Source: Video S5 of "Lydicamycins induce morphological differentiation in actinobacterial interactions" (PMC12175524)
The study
The authors grow pairs of soil actinobacteria side by side on agar and use time-lapse photography, chemical analysis, mutants and transcriptomics to study how one colony may affect another.

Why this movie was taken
It pairs the soil isolate Streptomyces sp. P9-2B2 (not described as modified here) with Streptomyces coelicolor M1146, a laboratory strain with four biosynthetic gene clusters deleted, including that for the prodiginine pigments. Spore spots of 10 µl were placed 1.5 cm apart on potato dextrose agar at 30 °C. One whole-plate view; no fluorescent marker, so colours are those of the colonies and agar. The colonies are unlabelled; P9-2B2 is probably on the left, as in a similar figure. Images were taken every 60 min; the caption says 10 days, but the file has only 156 frames and no clock. No scale bar.

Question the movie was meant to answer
Do the size, surface and colour of each colony change over time beside the other, and if so when and where?

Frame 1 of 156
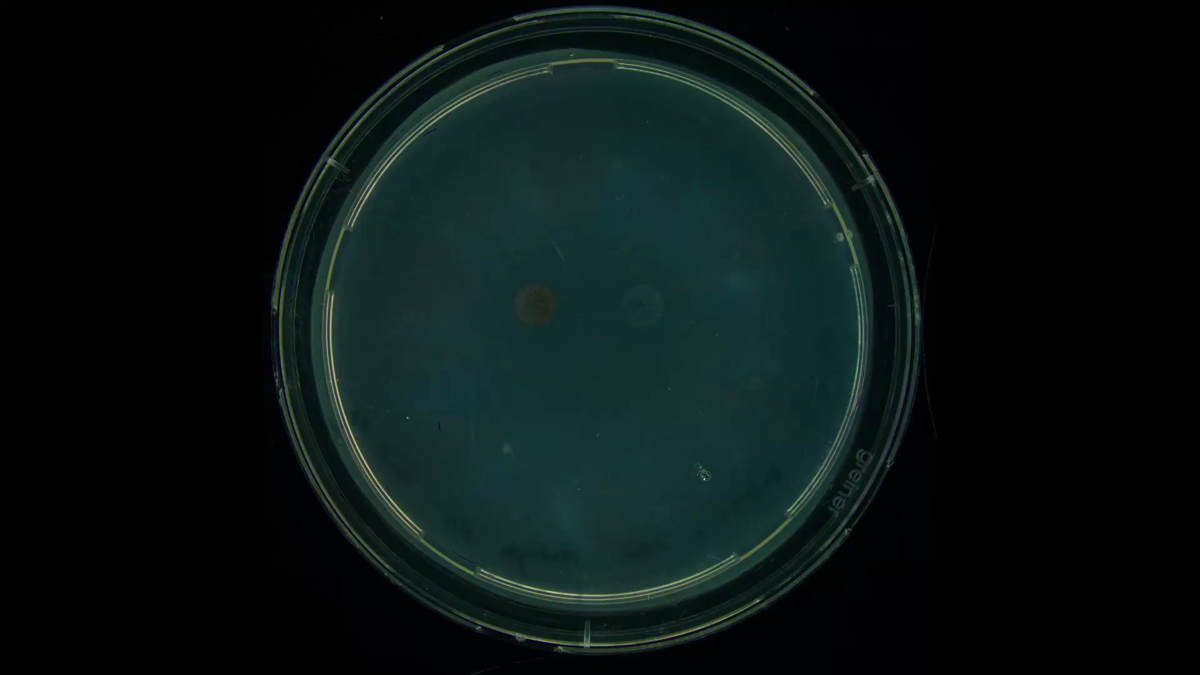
Two Streptomyces populations sit on one nutrient agar plate, close enough to influence each other through diffusible products before their hyphae could meet. Streptomyces spores normally germinate into branching hyphae that grow at their tips and form a substrate mycelium in and on the agar. As nutrients run down, the colony raises hydrophobic aerial hyphae that divide into spore chains, giving a matt, powdery surface. Pigments and antibiotics are often made around this switch. A neighbour can alter either programme by competing for nutrients or iron, changing the pH, or secreting inhibitors or signals. M1146 lacks its actinorhodin, prodiginine, CDA and coelimycin clusters, so it cannot answer with those familiar products. The movie therefore asks whether growth, development or colour changes in either partner, and whether any change begins on the facing side.

At this point both populations are still confined to their inoculation spots, with clear agar between them and no raised or powdery aerial growth. The presumed P9-2B2 spot already has a faint brownish tint, while the presumed M1146 spot is a thin, nearly transparent film. The tint may come from spores or material carried in the inoculum, or from early growth; one frame cannot separate these. Nothing yet indicates an interaction.

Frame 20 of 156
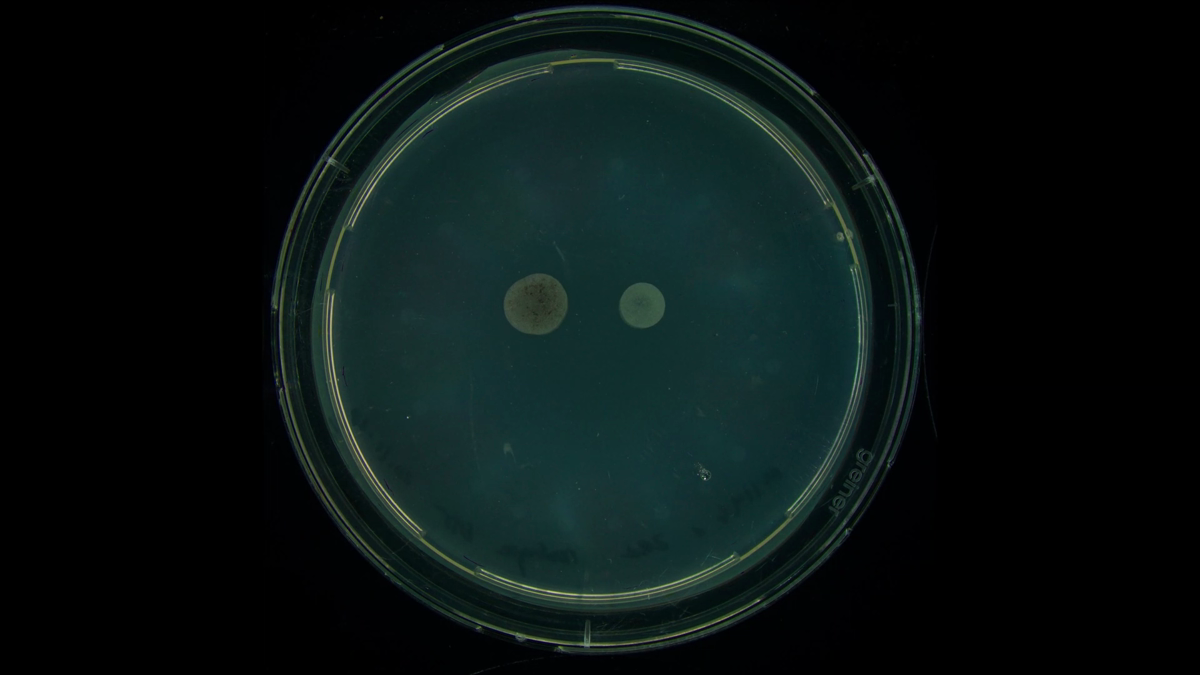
Both populations have left the lag phase, but they use their new growth differently. After little change at first, both films thicken at about the same time, consistent with spores having germinated and hyphae branching into a denser, light-scattering mycelium. The presumed M1146 then becomes an even, opaque lawn almost within its original footprint. The presumed P9-2B2 instead expands by roughly half in diameter, mostly in the last third of the interval, with a pale outer zone around a darker, speckled inoculation area. Its tint was there before growth was visible, so it probably came with the inoculum; the specks may be spore clumps, dense microcolonies or pigment.

Judged from the 1.5 cm spacing, its edge advances about 0.2 mm per hour at the stated interval. That is fast for *Streptomyces* tip growth alone, so passive spreading, perhaps surfactant-aided, may contribute. The expansion is nearly even all round, so this size difference can be strain-intrinsic; no response on the facing sides is evident.

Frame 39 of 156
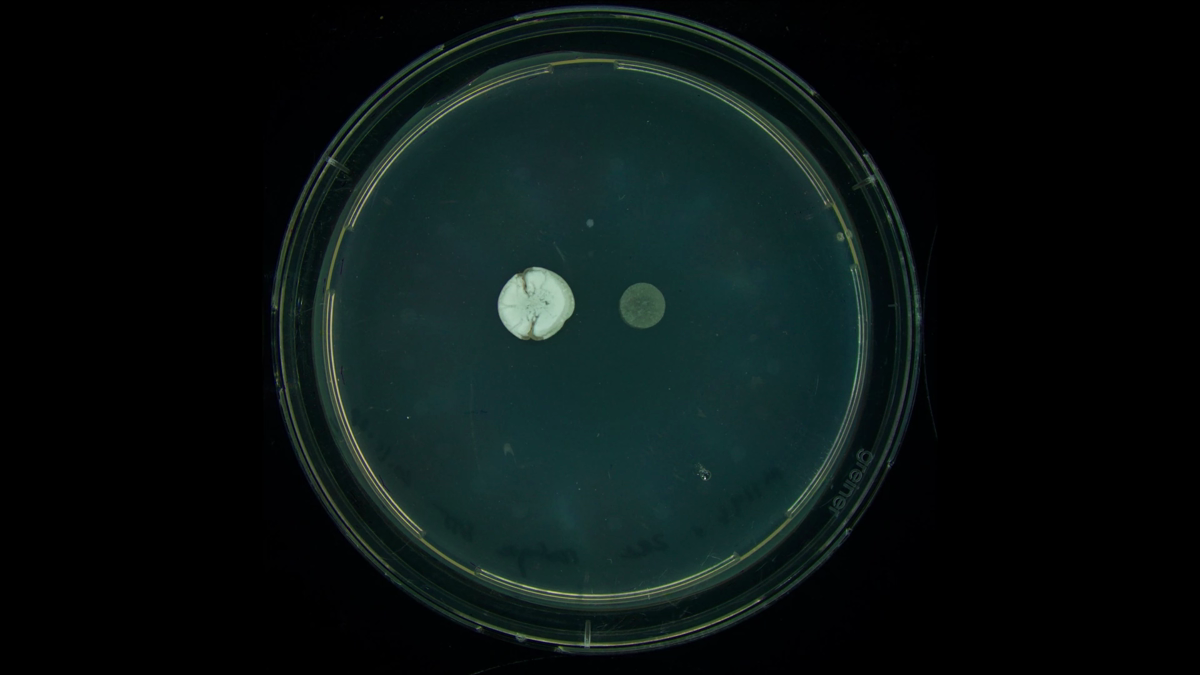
The presumed P9-2B2 switches from spreading to development. Its edge slows from about 0.14 mm per hour at frames 20-22 to about 0.02 at frames 25-29, just before it whitens, then creeps at 0.03-0.04, closer to hyphal growth than to passive spreading. Between frames 29 and 33 most of its interior turns white and matt, as expected when hydrophobic aerial hyphae break the surface. Whitening then moves outward into the younger rim, probably following mycelial age and local nutrient depletion; white alone does not show sporulation. Dark clefts, already beginning at frame 29, stay bare, perhaps where the mat buckled as it grew.

The last rim to whiten is a crescent facing the presumed M1146. Expansion is similar on both sides, so extra growth there hardly explains the lag; a diffusible influence is possible, but so is local unevenness.

M1146 keeps its footprint and raises no visible aerial layer. Its overall brightness holds steady while its lawn slowly becomes mottled, so it shows no sign of lysis or loss of mycelium; uneven thickening is the simplest reading. Slow intrinsic growth or inhibition could explain its arrest; no M1146-alone control is shown. A tiny third spot brightens nearby at frames 28-34 without widening, perhaps a stray microcolony or contaminant.

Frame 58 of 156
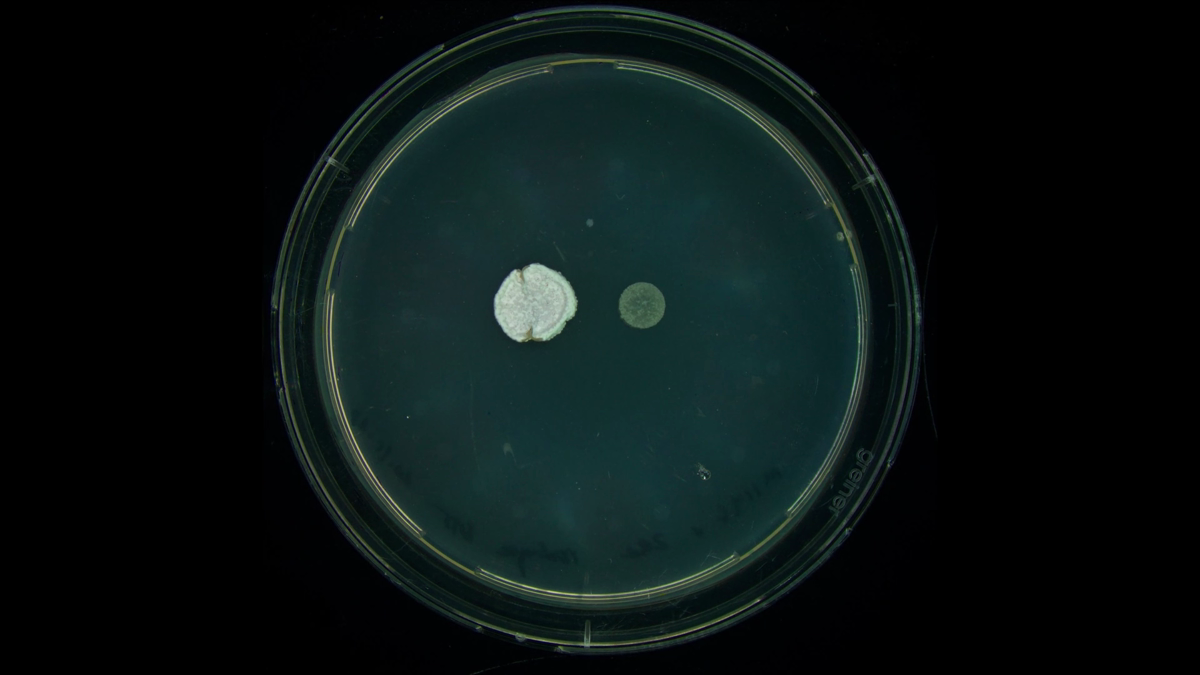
The presumed P9-2B2 moves on from raising aerial hyphae to what is probably spore maturation. Its aerial layer first closes over the central clefts and covers the crescent facing the presumed M1146 by about frame 49, leaving notches at two opposite edges. From about frames 49-52 the older interior turns speckled and greyish, as expected when aerial hyphae divide into spores that deposit wall pigment, though spores cannot be resolved here. The facing crescent does not dim in this way, so it keeps its place as the youngest aerial tissue: its development was delayed, not blocked.

Both colonies now change edge form first on the sides that face each other. The P9-2B2 margin advances only about 0.02 mm per hour there and 0.03 on the far side, but by frames 55-58 its facing half is finely lobed while the far half stays nearly smooth. M1146 still lacks visible aerial growth and gains only about 0.1 mm, mostly on its facing edge, which roughens from about frame 46 while its far edge stays smooth. Separate groups of hyphae are probably advancing unequally. A shared diffusible cue or depletion in the agar between the colonies could cause this paired response, though uneven inoculum is possible.

The tiny third spot does not grow. Because it was never seen to widen, it cannot show whether inhibition reaches that far.

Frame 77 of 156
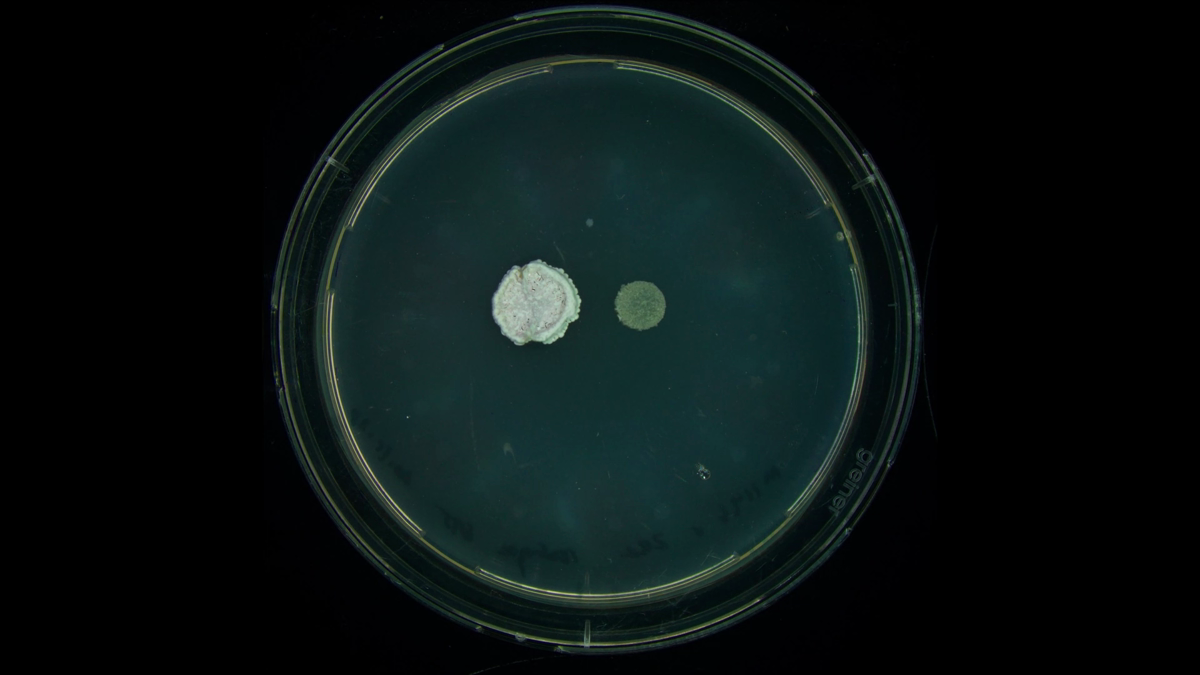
The presumed M1146 is still alive and growing: it widens by roughly a tenth, thickens into a more opaque, granular yellowish lawn and develops a ragged edge, so its earlier "arrest" was a slow phase. Most of this advance is toward the presumed P9-2B2, roughly 0.03 mm per hour against 0.01 or less on the far side. That argues against dominant growth inhibition from the neighbour. A diffusible stimulus or locally freed nutrients could explain the bias, as could uneven inoculum or agar. It still raises no visible aerial layer.

P9-2B2 creeps outward at about 0.01–0.03 mm per hour, least on its far side, and its margin lobes swell into knobs, strongest around the facing half. Aerial growth covers the lower notch, while the upper one remains partly bare. From about frame 67, dark specks gather in the older interior, including along the inner border of the whiter facing crescent. They could be pigmented exudate droplets, pits left by local lysis, or patches of mature spores.

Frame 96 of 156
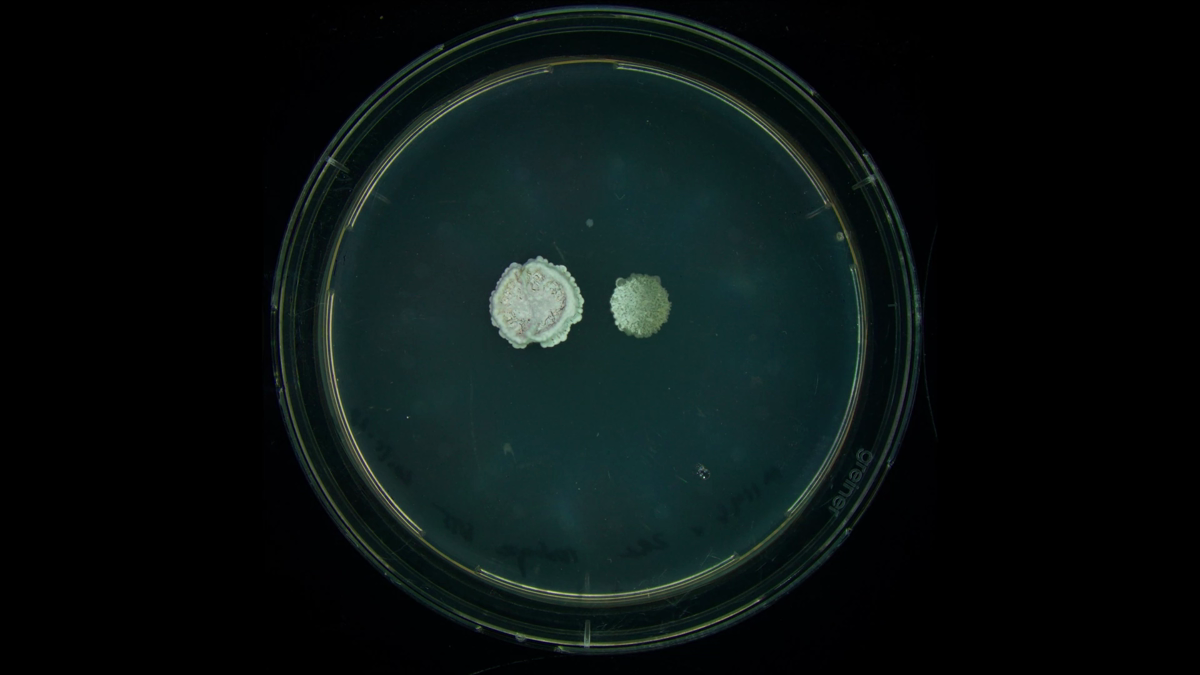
The presumed M1146 begins what is probably its own aerial development, starting on the side facing the presumed P9-2B2. The first pale tips appear at the facing margin around frames 78-80; rough, pale growth then spreads inward to about half of the facing side by frame 88 and over four-fifths by frame 96, while most of the far half stays duller and yellowish. A neighbour's signal, siderophore or local nutrient drain could trigger this; in another soil *Streptomyces*, desferrioxamine B from a neighbour induces both directional growth and aerial hyphae (PMC13061897). Uneven inoculum is still possible, and paleness alone does not prove aerial hyphae.

M1146 also widens by about a fifth and grows marginal knobs, advancing about 0.05 mm per hour at its flanks. Its growth bias reverses as the pale front spreads: until about frame 87 the facing edge leads (about 0.045 against 0.03 mm per hour on the far side), and afterwards the far edge leads (about 0.04 against 0.03). The facing side may therefore be turning from spreading to differentiation, or running short of nutrients.

P9-2B2 creeps on at about 0.02 mm per hour in both directions, and its knobs enlarge. Its dark specks join into brownish furrows inside the pale rim, which favours cracking or local collapse of ageing mycelium over droplets. The tiny third spot shows no growth.

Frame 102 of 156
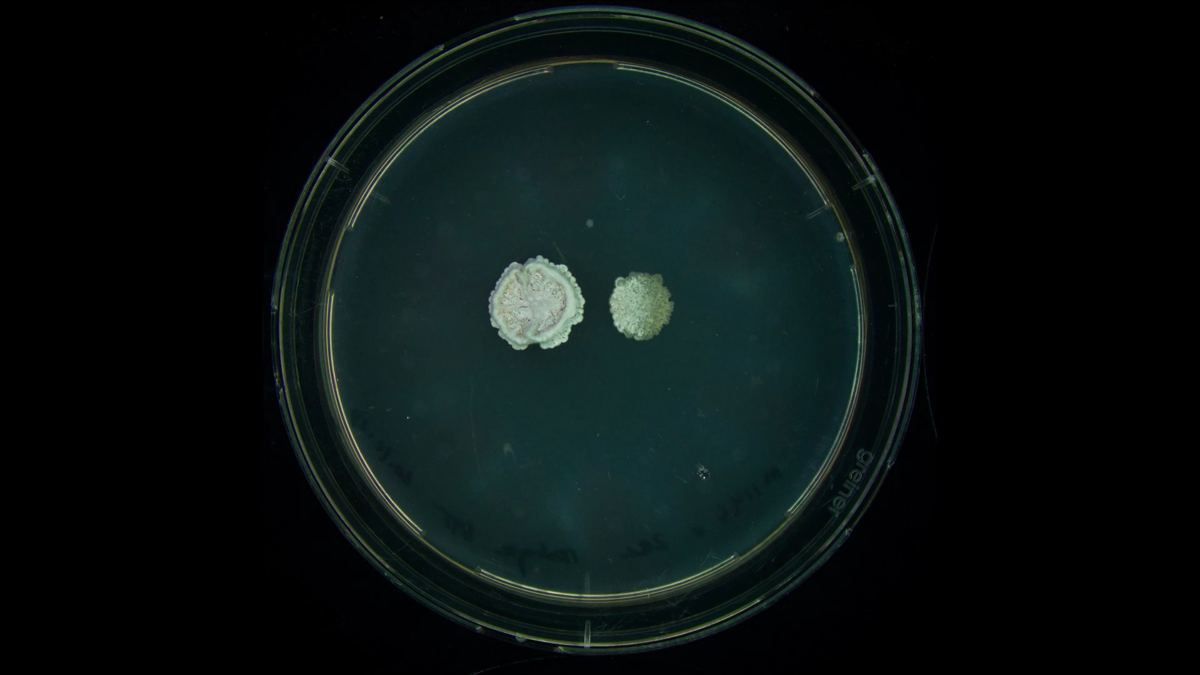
The presumed M1146 keeps growing and developing, and its edge still advances least toward its neighbour. Over six frames it gains about 0.05 mm per hour on its far side and at its flanks, against roughly 0.02 on the facing side, so the lead of the far edge that began around frame 87 widens. Nutrient depletion or a weak inhibitor between the colonies could cause this, as could hyphae on that side shifting from spreading to development. The last fits the pale, rough patches, probably aerial hyphae, which now cover nearly all the facing half and begin to enter the far half, whose lower part stays yellowish. The oldest pale tissue at the facing side also takes on a faint brownish tint, perhaps from early spore maturation or ageing.

The presumed P9-2B2 creeps on at about 0.02 mm per hour. Its brown furrows continue to lengthen and darken slightly, consistent with further cracking or local collapse of the mature mat. A fold between the two notches becomes clearer, consistent with buckling. The third spot shows no growth.

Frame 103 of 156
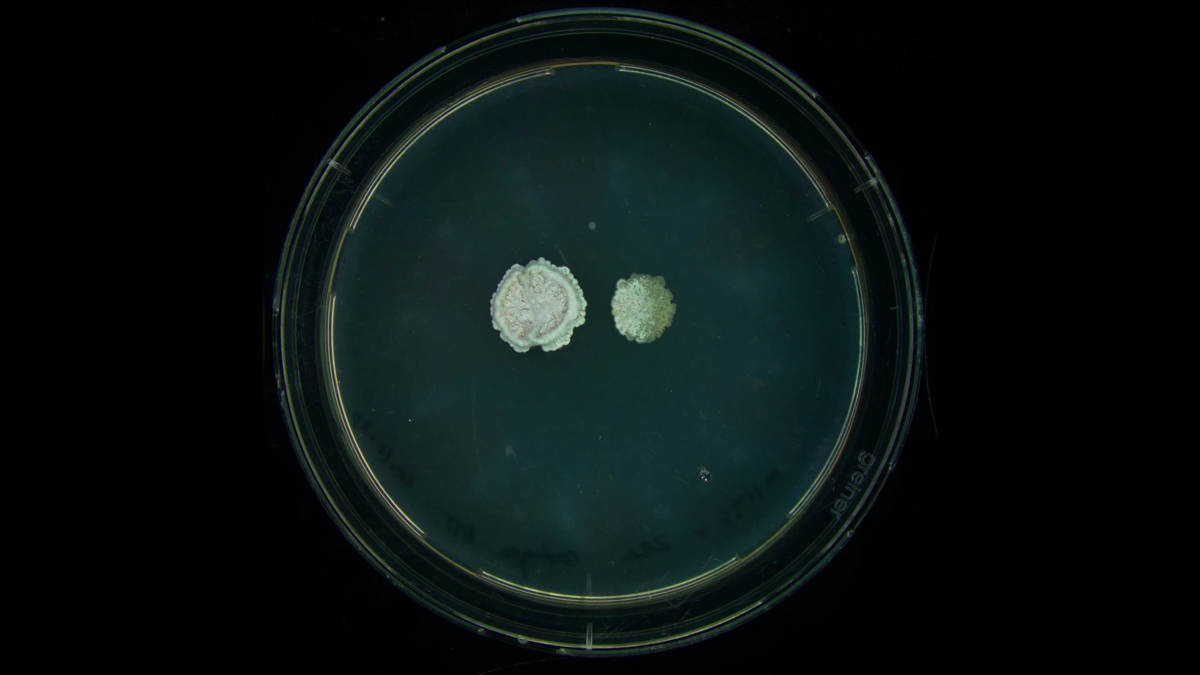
Neither colony shows a clear biological change in this single interval. Both colonies, the tiny third colony and the dish move together by the same small amount, so the plate shifted and the apparent displacement is not growth or attraction.

At the recent rate, the presumed M1146 would advance only about 0.05 mm in an hour, less than the image resolves. Its outline and marginal knobs fit that slow growth, and the gap to its neighbour stays essentially the same. The absence of a jump in size also argues against many unrecorded hours here.

The presumed M1146 keeps its rough, pale growth on the facing and upper parts, with the far lower part yellower. The dark pits between its patches look slightly softer, as do some furrows of the presumed P9-2B2, but a change of lighting or focus with the shift could explain this. P9-2B2 keeps its fold, notches and pale rim. The developmental asymmetry in M1146 therefore persists, without new evidence for its cause.

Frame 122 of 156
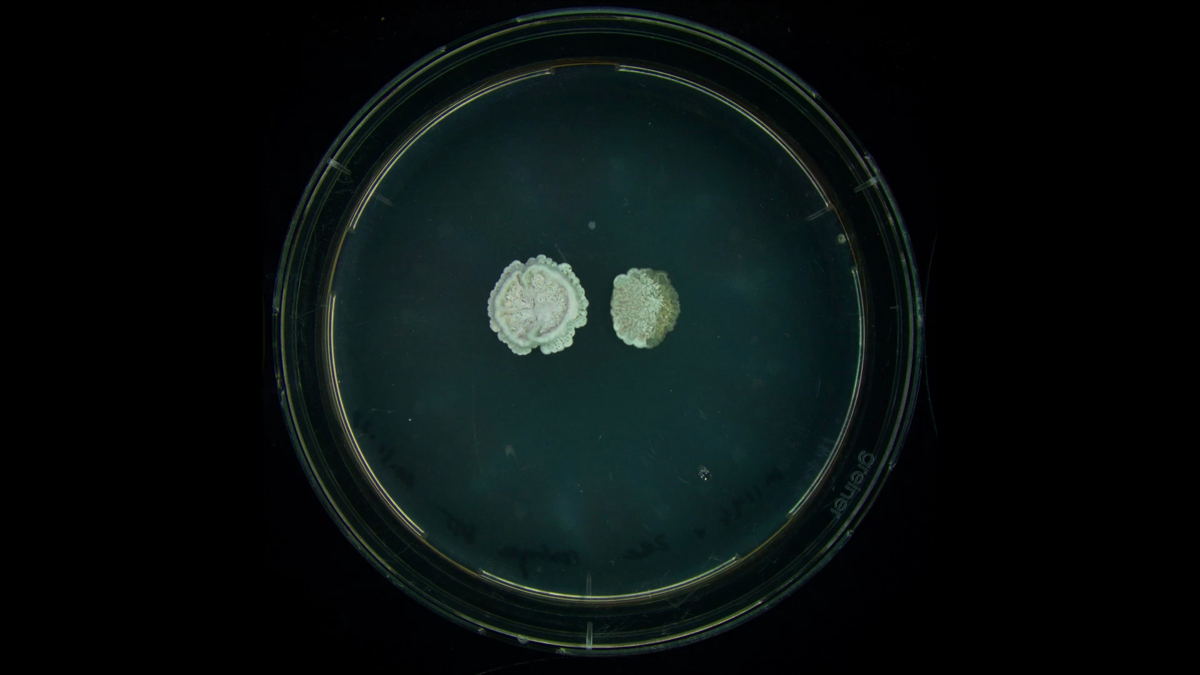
The presumed M1146 is now clearly asymmetric: it keeps spreading at its flanks and far side (about 0.04 mm per hour) while its facing edge nearly stops (below 0.01) and flattens. This continues the bias seen at frame 102. A gap of about 3.4 mm remains, so contact cannot be stopping it. The presumed P9-2B2 also advances somewhat less toward its partner (about 0.014 mm per hour) than away from it (0.02), which fits shared nutrient depletion between them, though a diffusible inhibitor remains possible.

Development in M1146 follows the same axis. Knobs on the lower facing margin are already thick and white by about frame 107, and those on the upper facing margin follow by frames 113-116, probably covered by aerial hyphae; the far margin stays thin, dull and yellowish, as expected of young substrate mycelium. Behind the facing rim, the oldest pale tissue is brownish by about frame 104 and then slowly darkens, perhaps through spore maturation or ageing. Early differentiation there could itself slow expansion.

P9-2B2's brownish furrows change little through this interval, so they show neither clear repair nor further collapse. The third spot still shows no growth.

